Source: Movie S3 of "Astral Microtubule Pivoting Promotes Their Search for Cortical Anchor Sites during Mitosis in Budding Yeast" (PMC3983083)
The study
The authors film mitosis in living Saccharomyces cerevisiae at high time resolution and measure how the spindle and astral microtubules move. They compare wild type with strains lacking Kar9 (which links microtubules to myosin on actin cables) or Num1 (the cortical anchor for dynein).

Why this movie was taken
It is the example of a num1Δ cell, in which microtubules cannot off-load dynein to the cortex. Microtubules are labelled with GFP-TUB1 (white on black). In this movie series the spindle is the thick bright line and astral microtubules are the fainter lines growing outwards from its ends (the spindle pole bodies). Single panel; each frame is a maximum-intensity projection of a z-stack (5 slices stated). The cell outline and bud neck are not marked. The printed clock (min:s) runs from 00:00 to 09:58. The caption implies 0.4 s intervals, but clock and frame count suggest about 0.6 s per file frame, with about half the frames repeated. Scale bar 2 µm.

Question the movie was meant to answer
How do the spindle and its astral microtubules behave over time in a mitotic cell without Num1?

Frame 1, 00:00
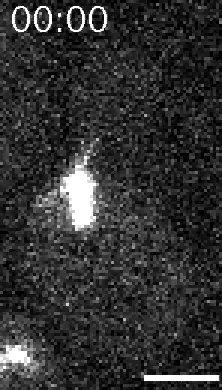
The budding yeast cell is holding a short bipolar spindle in its mother, just behind the bud neck. GFP-tubulin marks it as a compact bar about 1.7 µm long, a length typical of metaphase, before anaphase elongation. A spindle pole body at each end, embedded in a nuclear envelope that stays closed in yeast mitosis, nucleates spindle microtubules inward and astral microtubules into the cytoplasm.

Because the bud neck fixes the division plane in advance, the astral microtubules must bring the spindle to the neck and align it along the mother-bud axis. In wild type, Kar9 links microtubule plus ends to myosin on actin cables, which guides them toward the bud. Dynein is also carried on plus ends, then off-loaded to cortical Num1, where it pulls on the microtubule and draws the spindle toward or through the neck. Here Num1 is missing, so dynein should lack its anchor while Kar9 remains, and the movie tests how much spindle movement survives.

Unpolymerised GFP-tubulin faintly fills the cytoplasm and outlines the cell: a large mother containing a dark vacuole, and a bud about 2.4 µm wide. The bud-facing (upper) pole sits about 0.5 µm behind the neck, and the spindle lies within roughly 12° of the mother-bud axis, so metaphase positioning is nearly complete. From this pole a thin astral microtubule less than 1 µm long reaches the neck opening, and a fainter one probably runs sideways toward the mother's flank. The lower, mother-facing pole shows none, though dim or out-of-slice microtubules could be missed.

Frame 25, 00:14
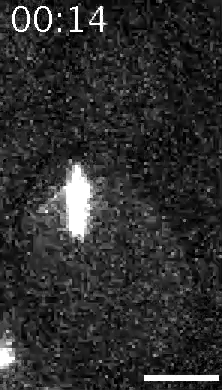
The astral microtubules at the upper pole are remodelling while the spindle only settles slightly. Over roughly the first 7 s, the microtubule pointing forward from this pole swings into line with the spindle axis. By 00:14 it remains as a short, tapered stub, so it has probably depolymerised from its plus end, although tilting out of the projection plane would also shorten it. The side microtubule reappears in nearly the same place throughout, which makes it a real second microtubule from this pole.

The spindle body rotates a few degrees and shifts about 0.2 µm away from the stub. The bright profile now measures about 2.1 µm, but the gain is mostly the narrow stub, with the side microtubule meeting the spindle below it. This is therefore more likely astral overlap than anaphase elongation.

Swinging could come from Kar9-myosin guidance or simply thermal pivoting at the pole. So small a shift, which could include cell drift, shows no sustained pull.

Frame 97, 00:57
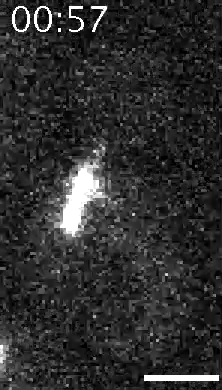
The astral array at the upper pole changes sides, and the spindle then turns in place. The old side microtubule stays visible until about 00:28, fades by 00:36 and is gone at 00:43, so it has probably depolymerised, though it may have left the imaged slices. A short microtubule on the opposite flank is faint at 00:28 and clear from 00:43. The forward microtubule also lengthens again, to roughly 0.6 µm.

At 00:43 the forward microtubule already leans toward the new side while the spindle is nearly upright. The spindle follows, turning about 15°, mostly after 00:50. That order suggests the microtubule steers its pole, perhaps through Kar9-myosin guidance or by pushing on the cortex; thermal swivelling remains possible. The spindle midpoint barely shifts, so there is reorientation without the sustained translation expected of strong cortical dynein pulling.

The spindle body has not elongated, consistent with continuing metaphase, and the lower pole still shows no astral microtubule.

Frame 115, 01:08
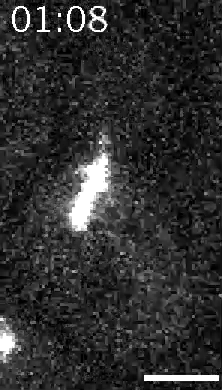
The upper pole keeps growing, swinging and losing astral microtubules, yet the spindle barely turns in response. The flank microtubule lengthens into a backward-pointing barb by about 01:00-01:01, then shrinks to a shoulder by 01:07. That fits growth followed by catastrophe, although tilting out of the slices could mimic the loss. By 01:08 a shoulder marks the other flank, possibly a new short microtubule.

The forward microtubule persists, leaning outward at 01:01-01:02 and returning upright by 01:04. Its angle changes within a second or two without a matching spindle turn, which weakens my earlier suggestion that it steers its pole. Pivoting at the spindle pole body, or weak transient cortical or Kar9-myosin contact, now seems more likely.

The spindle shifts about 0.3 µm sideways and slightly forward, bringing its upper pole closer to the bud neck, with much of the lower pole's displacement complete by 01:00. The cell outline hardly moves meanwhile, so the step occurs inside the cell, but it is too small and brief for a sustained dynein-like pull. Spindle length stays near 2 µm, still metaphase-like, and the lower pole shows no convincing astral microtubule.

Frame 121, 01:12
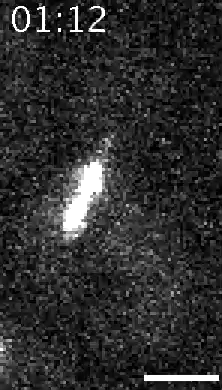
The upper pole still turns over short astral microtubules without producing a convincing spindle pull. The flank shoulder seen at 01:08 persists through 01:09 and 01:10, then fades almost completely by 01:12. That persistence supports my reading of it as a short-lived microtubule. Its loss may mean depolymerisation, but the neighbouring cell's signal at the field edge also dims, so a focus change could contribute.

The forward microtubule stays about 0.6-0.7 µm long and swings outward after 01:09, remaining attached as a thin, faint line while the spindle turns by no more than a few degrees. This again fits pivoting at the spindle pole body, or weak Kar9-myosin contact.

The spindle begins to slip back into the mother, away from the neck and its forward microtubule's tip, by up to 0.3 µm. The mother and bud outlines stay almost still, so this is movement within the cell rather than drift. Microtubule pushing at the neck could do it, as could loss of a weak forward pull or passive relaxation. Spindle length stays near 2 µm, still metaphase-like.

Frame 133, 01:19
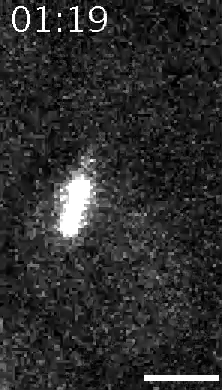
The upper pole keeps pivoting its astral microtubules, and the spindle answers only with small rocking and a probable tilt. The forward microtubule stands nearly upright at 01:13-01:14, swings well outward by 01:15-01:16, then returns by 01:18, staying roughly 0.5-0.7 µm long. The spindle turns slightly the opposite way during the outward swing, which argues against this microtubule pulling its pole. Pivoting at the pole or weak, brief Kar9-myosin contact still fits.

A flank shoulder reappears by 01:13 and persists as a faint barb until 01:18. Yeast microtubules typically grow about 1-2 µm per minute, too slow to rebuild it in a second, so its loss at 01:12 was probably tilt or defocus rather than depolymerisation, as I had suggested.

The spindle's projected length falls from about 2.0 to 1.7 µm, mostly after 01:18, as the upper pole recedes and the lower pole barely moves. Tilting in depth, or less astral overlap at the pole, explains this better than true shortening. It remains metaphase-like.

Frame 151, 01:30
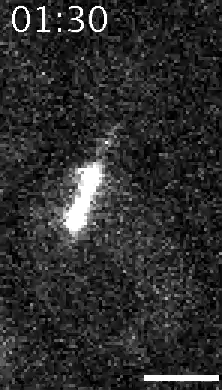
The upper pole grows a longer astral microtubule that reaches through the bud neck, while the spindle rocks and then makes a small forward shift. The forward microtubule lengthens from roughly 0.7-0.8 to about 1.1 µm, most clearly from 01:26, placing its tip just inside the base of the bud. That is compatible with plus-end growth at about 2 µm per minute, though better alignment with the imaged slices could add apparent length.

The spindle leans over by about 10° up to 01:28, then partly recovers by 01:30 as this microtubule swings outward. Such opposite rotation again suggests pivoting at the pole rather than steering. The flank microtubule is clear from 01:24 to 01:28, then much weaker at 01:30.

After 01:24 the spindle advances about 0.3 µm toward the neck and the growing tip, regaining most of the ground it lost over the preceding seconds. The cell outline stays still, so drift does not explain this, and the direction argues against this microtubule pushing it backward; weak Kar9-dependent pulling into the bud is possible. Projected length returns to about 2 µm, supporting the earlier tilt reading rather than anaphase. A faint tail at 01:26-01:28 may be the lower pole's first visible astral microtubule.

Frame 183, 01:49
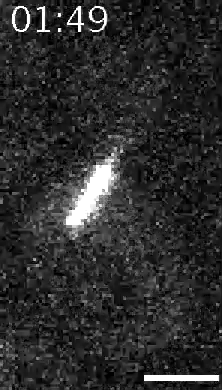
The upper pole comes into line with its forward astral microtubule, giving the clearest spindle turn so far. The microtubule swings far outward by 01:36, at roughly 1.1 µm long, while the spindle rotates slightly the opposite way. By 01:39 it has swung back toward the spindle axis, and the spindle then keeps turning toward the microtubule's side, about 10-15° between 01:36 and 01:49. The net result is mainly a sideways shift of the upper pole by about 0.3 µm, with less movement of the lower pole. The microtubule projects through the neck, its tip near the cortex on that side of the bud base, so the turn leaves the spindle pointing at one side of the neck and about 25° off the mother-bud axis.

Fast swings still look like pivoting, but this slower alignment revives steering, which I had discounted. Kar9-myosin guidance could provide it, as could tip pushing or thermal rotation. The midpoint retreats about 0.3 µm by 01:36 and recovers by 01:43, so there is still no sustained dynein-like pull.

The microtubule ends near 0.8 µm, through shortening or tilt. The flank microtubule is lost from view after 01:36. A faint lower-pole tail recurs between 01:31 and 01:39, probably a short astral microtubule. Spindle length stays near 1.9-2 µm, still metaphase-like.

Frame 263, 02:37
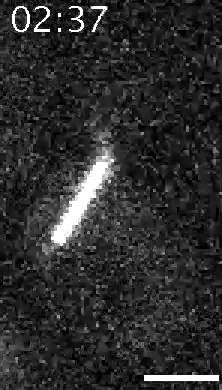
The spindle has probably begun slow anaphase elongation, inside the mother cell. Its tubulin bar grows from about 1.9 to 2.5 µm over 48 s, in uneven steps, and becomes thinner and more uniform. This exceeds every earlier length, and the growth is in the bar itself rather than astral overlap. At about 0.75 µm per minute, it lies between the published fast (about 1.1) and slow (about 0.4) anaphase rates for this yeast (PMC5192431), where kinesin-5 motors slide overlapping interpolar microtubules apart. Flattening into the imaged plane could contribute, so continued growth is needed to confirm it.

The upper pole ends almost where it began, about 0.3-0.4 µm behind the bud neck, so the lower pole's retreat deeper into the mother accounts for most of the lengthening. The spindle makes no net advance toward the bud, although its long-lived astral microtubule reaches into the neck. That microtubule swings outward by 01:57 while the spindle turns upright; the spindle then rotates back about 15° by 02:21, roughly aligning with it. This repeats the slower alignment, compatible with Kar9 guidance, tip pushing or passive rotation. By 02:37 it is short, faint and angled the other way. A dim stub at the lower pole may be an astral microtubule.

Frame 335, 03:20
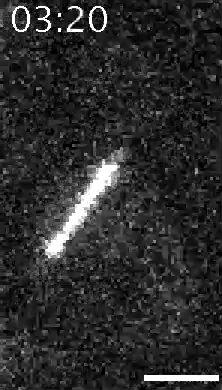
The spindle keeps elongating slowly, which supports the anaphase reading. Its tubulin bar lengthens unevenly from about 2.6 to 2.9 µm in 43 s, and the apparent shortening at 02:58 is probably tilt or defocus. Between 02:58 and 03:13 its middle is thinner and dimmer than its ends. That would fit kinetochore microtubules shortening toward the poles and leaving a sparse interpolar bundle, but the bar looks even again at 03:20, so this remains tentative.

The lower pole retreats about 0.3 µm further into the mother while the upper pole shifts slightly sideways and stays behind the neck. The spindle therefore lengthens without advancing toward its upper astral microtubule, consistent with internal sliding by kinesin-5 rather than a cortical pull on that pole.

That microtubule stays short, swinging outward at 02:51, almost disappearing at 02:58, then pointing outward again at 03:20, about 0.4 µm long. The spindle rocks by about 10°, with little net turn. The lower pole now carries a faint astral microtubule of its own, recurring from about 02:45 and most consistent from 03:09, nearly in line with the spindle and pointing toward the mother's cortex. It could in principle pull this pole back, but it stays dim and the pole makes no abrupt move.

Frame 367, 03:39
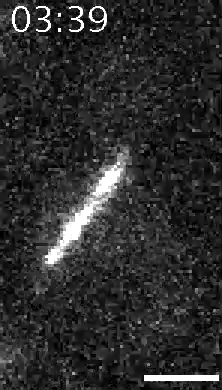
The lower pole keeps its astral microtubule, which is now clear in single frames. It is visible in changing orientations from 03:26 and reaches roughly 0.9-1 µm at 03:33-03:36 before fading to a faint trace at 03:39, through depolymerisation or tilt. Since a dim tail already stood at this pole over the preceding seconds, it has probably brightened, lengthened or tilted into the imaged slices rather than newly formed.

The spindle still turns little, rocking by about 5-7° around nearly the same axis even with astral microtubules at both ends. The upper microtubule, about 0.4-0.5 µm long, swings inward at 03:26 and outward by 03:30, which again looks like pivoting. Neither pole shows the sustained movement expected of anchored dynein.

The spindle bar lengthens unevenly from about 2.9 to 3.1 µm. This is close to its frame-to-frame scatter but continues the slow anaphase trend. Its tubulin thins beside the lower pole at 03:30-03:36, perhaps from kinetochore microtubule shortening, but the thin region shifts toward the middle by 03:39, so this remains tentative.

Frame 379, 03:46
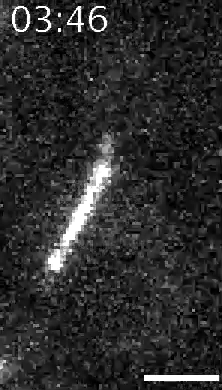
The spindle stays close to its previous orientation for most of the interval, then turns upright by about 7-8° between 03:45 and 03:46. The upper pole moves sideways by roughly 0.2 µm, and the lower pole moves less. The upper astral microtubule, about 0.6-0.7 µm long, lies roughly in line with the spindle at 03:42-03:45 and swings the same way during the turn, ending more upright than the spindle. This unusual joint movement is compatible with brief Kar9-myosin guidance or tip pushing, but neither leads visibly and thermal rotation could produce it too. The spindle midpoint barely advances, so sustained dynein-like pulling is still absent.

The lower pole's astral microtubule reappears as a short tail at 03:40, fades by 03:43-03:44 and is faintly visible again at 03:46. Such quick returns suggest tilt or weak signal more than repeated regrowth.

Spindle length stays near 2.8-3.0 µm, with no resolvable elongation over 7 s. Tubulin is again intermittently thin beside the lower pole, but the bar is continuous by 03:46.

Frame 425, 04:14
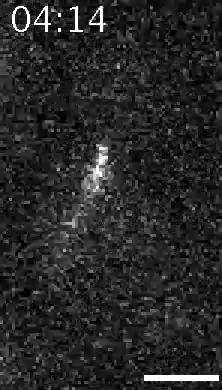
The spindle lengthens only slightly, to about 3.0-3.2 µm, while its upper pole pivots an astral microtubule against the side of the bud neck. Up to 04:00 the spindle leans over by about 5°, roughly in line with this microtubule. By 04:04-04:09 the microtubule has swung sharply outward, up to 0.9 µm long and strongly angled from the spindle, with its tip at or very near the neck wall. Yet the spindle has turned upright by several degrees, the opposite way, and its pole is not drawn after the tip. That argues against Kar9 pulling through this microtubule. Its tip pushing on the neck cortex could turn the pole this way, as could passive rotation.

The upper pole stays about 0.3 µm behind the neck while the lower pole backs by roughly 0.2 µm, so any elongation again comes from the mother side and sustained dynein-like pulling remains absent. The lower pole's astral microtubule is dim, and no longer convincing by 04:04.

By 04:14 most of the spindle has vanished from view, leaving a dim segment around the upper pole. The lower pole fades first and the neighbouring signal disappears too, so lost focus is far likelier than spindle disassembly; returning signal should confirm it.

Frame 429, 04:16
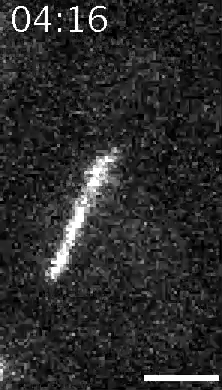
The spindle is intact: its full tubulin bar is back by 04:15, together with the neighbouring signal, so the disappearance at 04:14 was lost focus rather than disassembly. An anaphase spindle could hardly be rebuilt within about a second.

The upper pole continues to pivot its astral microtubule. At 04:15 this microtubule is probably nearly in line with the spindle, giving one almost straight profile about 3.6-3.8 µm long. By 04:16 it angles outward by some 25-30° as a tapered stub about 0.6 µm long, while the spindle turns by no more than a few degrees and the lower pole stays put. So fast a swing without a matching pole movement again favours pivoting over pulling.

Excluding the stub, the spindle measures about 3.2 µm, compatible with slow anaphase elongation but close to the scatter, since the astral junction is hard to place. The lower pole shows no convincing astral microtubule.

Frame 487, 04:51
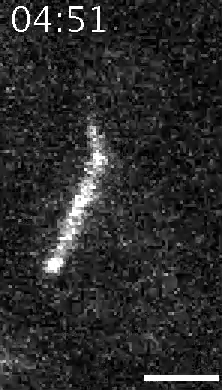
The upper pole swings its astral microtubule across to the opposite side of the spindle axis and lengthens it, yet the spindle neither follows steadily nor measurably elongates. The microtubule points outward at 04:16, is more upright at 04:22, and by 04:28 bends back by about 40° from the spindle. It grows from roughly 0.6 to 1 µm, compatible with plus-end growth near 2 µm per minute. By 04:45-04:51 it passes through the neck and its tip lies close to the opposite wall at the base of the bud, a position it holds for several seconds.

The spindle leans about 5° further at 04:22 and 04:40, when this microtubule is less sharply bent, and rights itself when the microtubule swings back. This loose co-movement could reflect weak Kar9 guidance, tip contact or passive rocking. Both poles advance only about 0.2 µm, about half of which is drift of the whole cell, so a microtubule that reaches the bud cortex still does not draw its pole through the neck. That is what loss of dynein's anchor would predict.

Spindle length stays near 3.1 µm, suggesting very slow or paused anaphase. The lower pole becomes a bright knob by 04:45, perhaps clustered short kinetochore microtubules or a microtubule seen end-on.

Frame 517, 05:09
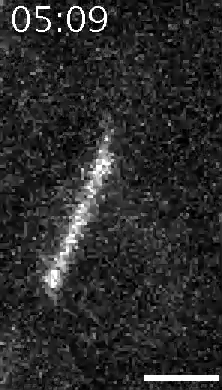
The spindle appears to resume elongating while its upper pole's astral microtubule swings back toward the spindle axis. The tubulin bar stays near 3.1 µm until 04:57, then reaches about 3.3-3.5 µm by 05:09. The lower pole retreats about 0.4 µm, mainly between 05:00 and 05:03, which brings it to within about 0.5-0.6 µm of the mother's cortex, while the upper pole holds nearly still behind the neck, so drift alone cannot explain the gain. Kinesin-5 sliding of interpolar microtubules would fit, though a step this abrupt probably includes some flattening into the imaged plane.

The upper astral microtubule, about 1 µm long, is bent back by roughly 45° until 04:57, stands upright at 05:00, and lies closer to the spindle's line from 05:03. The spindle rocks by only a few degrees and ends near its starting angle, so pivoting at the pole again fits better than steering. A faint tail at the lower pole by 05:07-05:09 may be a short astral microtubule, but it is not clearly seen before the pole retreats, which gives no evidence that it pulled.

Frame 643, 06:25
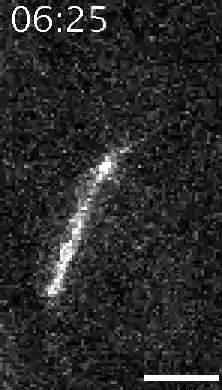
The spindle elongates only a little further, and tubulin is unevenly distributed along it, in a way that fits mid-anaphase. The bar grows from about 3.4 to 3.6-3.7 µm, apparently mostly by 05:21, with later readings scattering between 3.4 and 3.8 µm. The lower pole ends about 0.3 µm further back, only about 0.4 µm from the mother's cortex, while the upper pole nearly holds its place just behind the neck. This is again more like internal kinesin-5 sliding than pulling through the upper pole, and the spindle now spans most of the mother along this line.

Tubulin repeatedly thins between a bright knob at the upper pole and a thicker middle stretch, clearly from 05:21 to 05:48 and again at 06:25. Short kinetochore microtubules at the pole and overlapping interpolar microtubules at the midzone would produce this, although the pattern is weaker near the lower pole.

The upper astral microtubule swings outward by 05:21, is barely visible at 06:00, reappears as a faint line at 06:12, and points outward again at 06:25. The spindle rocks by only about 5°, so pivoting at the pole without sustained dynein-like pulling still fits. The lower pole carries a faint, short tail through much of this time, bent some 30° from the spindle axis toward the rear of the mother, so it is probably a real astral microtubule.

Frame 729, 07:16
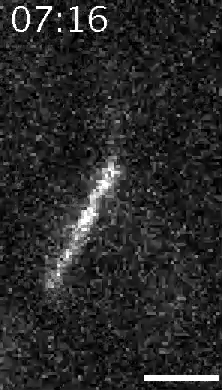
The upper pole's astral microtubule sweeps across the spindle axis and then stretches through the neck into the bud, while the spindle largely stays put. Pointing outward at 06:25, it is upright by about 06:31 and has swung roughly 60° to bend backward by 06:33. It is nearly upright from 06:43, about 1.1-1.2 µm long, and fades to a faint line by 07:16. So fast a swing is strong evidence for pivoting at the spindle pole body. It could be thermal or driven by brief Kar9-myosin contact, and I cannot exclude one microtubule fading as another appears.

For some 40 s its distal part lies inside the bud, where anchored dynein would normally act, yet the upper pole makes no lasting advance and remains behind the neck. The spindle ends leaning about 5° further over, away from this microtubule's direction, so neither steering nor a sustained dynein-like pull is evident.

Spindle length stays near 3.7 µm, suggesting slow or paused anaphase; the lower pole's roughly 0.2 µm advance by 06:43 is small enough to be drift or tilt. Tubulin now thins on both sides of a brighter middle stretch at 06:43, and beside the lower pole at 07:16. This strengthens the reading of an interpolar midzone overlap, though the pattern flickers with noise. The lower pole keeps a faint, short tail pointing rearward, probably an astral microtubule.

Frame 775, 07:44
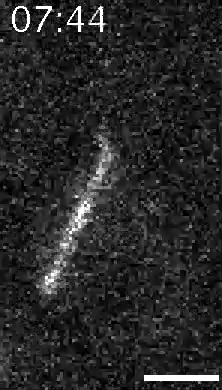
The spindle now shows a clearer mid-anaphase organisation. By 07:36-07:39 tubulin is concentrated in a central stretch about 1 µm long, with dimmer arms leading to a bright spot at each pole. This supports my midzone reading: interpolar microtubules probably overlap centrally, while short kinetochore microtubules cluster at the poles. The upper pole is dim again at 07:44, so noise or focus still alters the pattern.

The bar measures about 3.7-3.9 µm until 07:31, then scatters between 3.8 and 4.1 µm, consistent with slow elongation but barely above measurement error.

The upper pole's astral microtubule shortens from about 1.1 to 0.5-0.7 µm by 07:21, through depolymerisation or tilt. It then pivots between nearly upright and bent backward, is almost invisible at 07:36, and is bent back at 07:44. The spindle only rocks by about 3-4°, without sustained advance, so dynein-like pulling remains absent. The lower pole shows no convincing astral microtubule.

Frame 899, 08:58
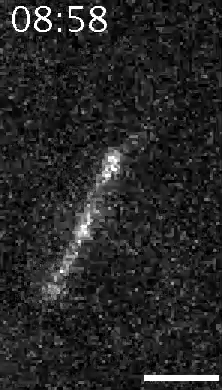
The spindle holds a mid-anaphase structure with little or no further elongation, while its upper pole swings its astral microtubule across to the other side. Most length readings scatter around 3.9-4.2 µm with little trend; the dip to about 3.6 µm at 08:21 is probably tilt.

The astral microtubule is upright at 07:57, bent backward at 08:09, short by 08:33, then points outward from 08:45, reaching faintly to about 0.8-1 µm at 08:58. Growth near 2 µm per minute could nearly supply that length, so either a new microtubule or the old one pivoting is possible. The spindle rocks by about 5° without net turn, and its upper pole stays behind the neck, so dynein-like pulling remains absent.

From 08:33, and most clearly by 08:58, a thin arm separates the upper-pole knob from a bright central stretch, strengthening the reading of clustered kinetochore microtubules and an interpolar overlap. The lower pole's tail is clear at 08:11-08:37, about 0.5 µm or more long and bent away from the spindle axis toward the rear of the mother, and weaker afterwards. It is probably a short astral microtubule that shortens or tilts, and the pole does not move with it.

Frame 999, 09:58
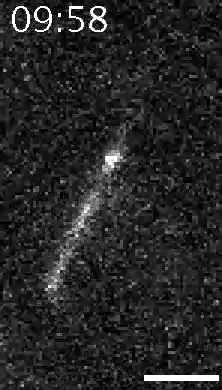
The spindle ends the movie in a mid-anaphase arrangement, still confined to the mother and rocking in place as its upper pole swings an astral microtubule. This microtubule lies nearly in line with the spindle at 09:09-09:19, bends sharply outward by about 09:24-09:28, about 1 µm long, shrinks to a short outward stub by 09:38, and is roughly back in line at 09:58, faint and about 0.8 µm long. The spindle turns upright by about 7° between 09:19 and 09:38, opposite to the outward swing, then leans back. Pivoting, or brief tip pushing on the neck cortex, fits this better than pulling. The lower pole shows a distinct bent tail at 09:11-09:20, a short astral microtubule toward the rear of the mother.

Spindle length scatters between 3.8 and 4.1 µm, so elongation remains slow or paused after roughly doubling since metaphase. A thin arm again separates the bright upper-pole knob from the central tubulin, supporting the midzone reading.

Throughout, astral microtubules remain dynamic without Num1, but no sustained dynein-like pull appears. The faint cell outline shows that the spindle never crossed the neck: its upper pole ends about 0.4 µm behind it, with the lower pole deep in the mother, so both poles are still on the same side of the division plane.

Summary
In budding yeast, kinesin-5 motors slide interpolar microtubules apart to elongate the spindle, while astral microtubules position it by two routes: Kar9-myosin guidance along actin, and dynein pulling from cortical Num1. This cell lacks Num1. Faint cytoplasmic GFP-tubulin outlines it as a large mother with a vacuole and a smaller bud.

Until about 01:49 the spindle stayed near 1.7-2 µm, typical of metaphase, with its upper, bud-facing pole about 0.3-0.7 µm behind the neck. That pole grew, lost and swung short astral microtubules while the spindle rocked and shifted back and forth by a few tenths of a micrometre. Elongation then probably began: about 2.5 µm by 02:37, 3.1 µm by 03:39, 3.4 µm by 05:09 and 3.8-4.1 µm after 07:44. The rate was roughly 0.65 µm per minute until 04:00 and under a quarter of that afterwards. The upper pole held its place, so the lower pole's retreat into the mother supplied most of the lengthening. Signal lost at 04:14 returned within a second, so focus failed, not the spindle. From about 06:43, tubulin increasingly looked concentrated at the poles and in a central stretch, as expected in mid-anaphase. The spindle was still wholly in the mother at 09:58.

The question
Without Num1, astral microtubules remain dynamic and mobile and can reach through the neck into the bud, notably at 01:26-01:49, 04:45-04:57 and 06:33-07:16. Yet the upper pole never follows them in. Its microtubule swings within seconds (01:13-01:18, 04:15-04:16, 06:25-06:33), usually without a matching spindle turn; at 04:04 and 09:28-09:38 the spindle turned the opposite way. Slower alignment at 01:39-01:49 leaves room for weak Kar9 guidance. No pole shows a sustained dynein-like pull.

The wild-type films of the same study look different. In one, the spindle lies across the neck with long astral microtubules at one or both poles; in the other, the upper pole moves about 0.8 µm into the bud around 01:40-02:30 with an astral microtubule lying along the bud cortex. This supports Num1-anchored dynein as the missing force, but with one num1Δ cell and no dynein marker the movie cannot prove it.

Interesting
1. The upper pole carried the brighter, longer astral microtubules; the lower pole had weaker ones, clearest at 03:09-03:46, 08:11-08:37 and 09:11-09:20. In other work the old pole body organises astral microtubules first and faces the bud (PMC7470843), which could explain this. The imbalance is fairly certain, its cause unknown. Imaging Kar9 and a pole-age marker such as Spc42-RFP would test it.

2. Elongation slowed from about 04:00. A fast then slow phase is normal in this yeast (about 1.1, then 0.4 µm per minute, PMC5192431), but both phases look slower here. The nucleus may be running out of room: by 05:20 the lower pole lay within about 0.5 µm of the mother's cortex and the upper pole was still behind the neck. Dynein may normally assist, or imaging may have damaged the cell. I am moderately sure of the slowing, unsure why. Longer, dimmer filming with a nuclear marker, beside wild type and dyn1Δ, would help.

3. The spindle sometimes turned opposite to its astral microtubule's swing, at 04:04-04:09 with the tip apparently at the neck wall. That could mean tip pushing or passive rotation. Confidence is low because tilt can mimic it. Three-dimensional tracking with a cortical marker, with and without brief actin depolymerisation, could separate pushing from Kar9-myosin forces.

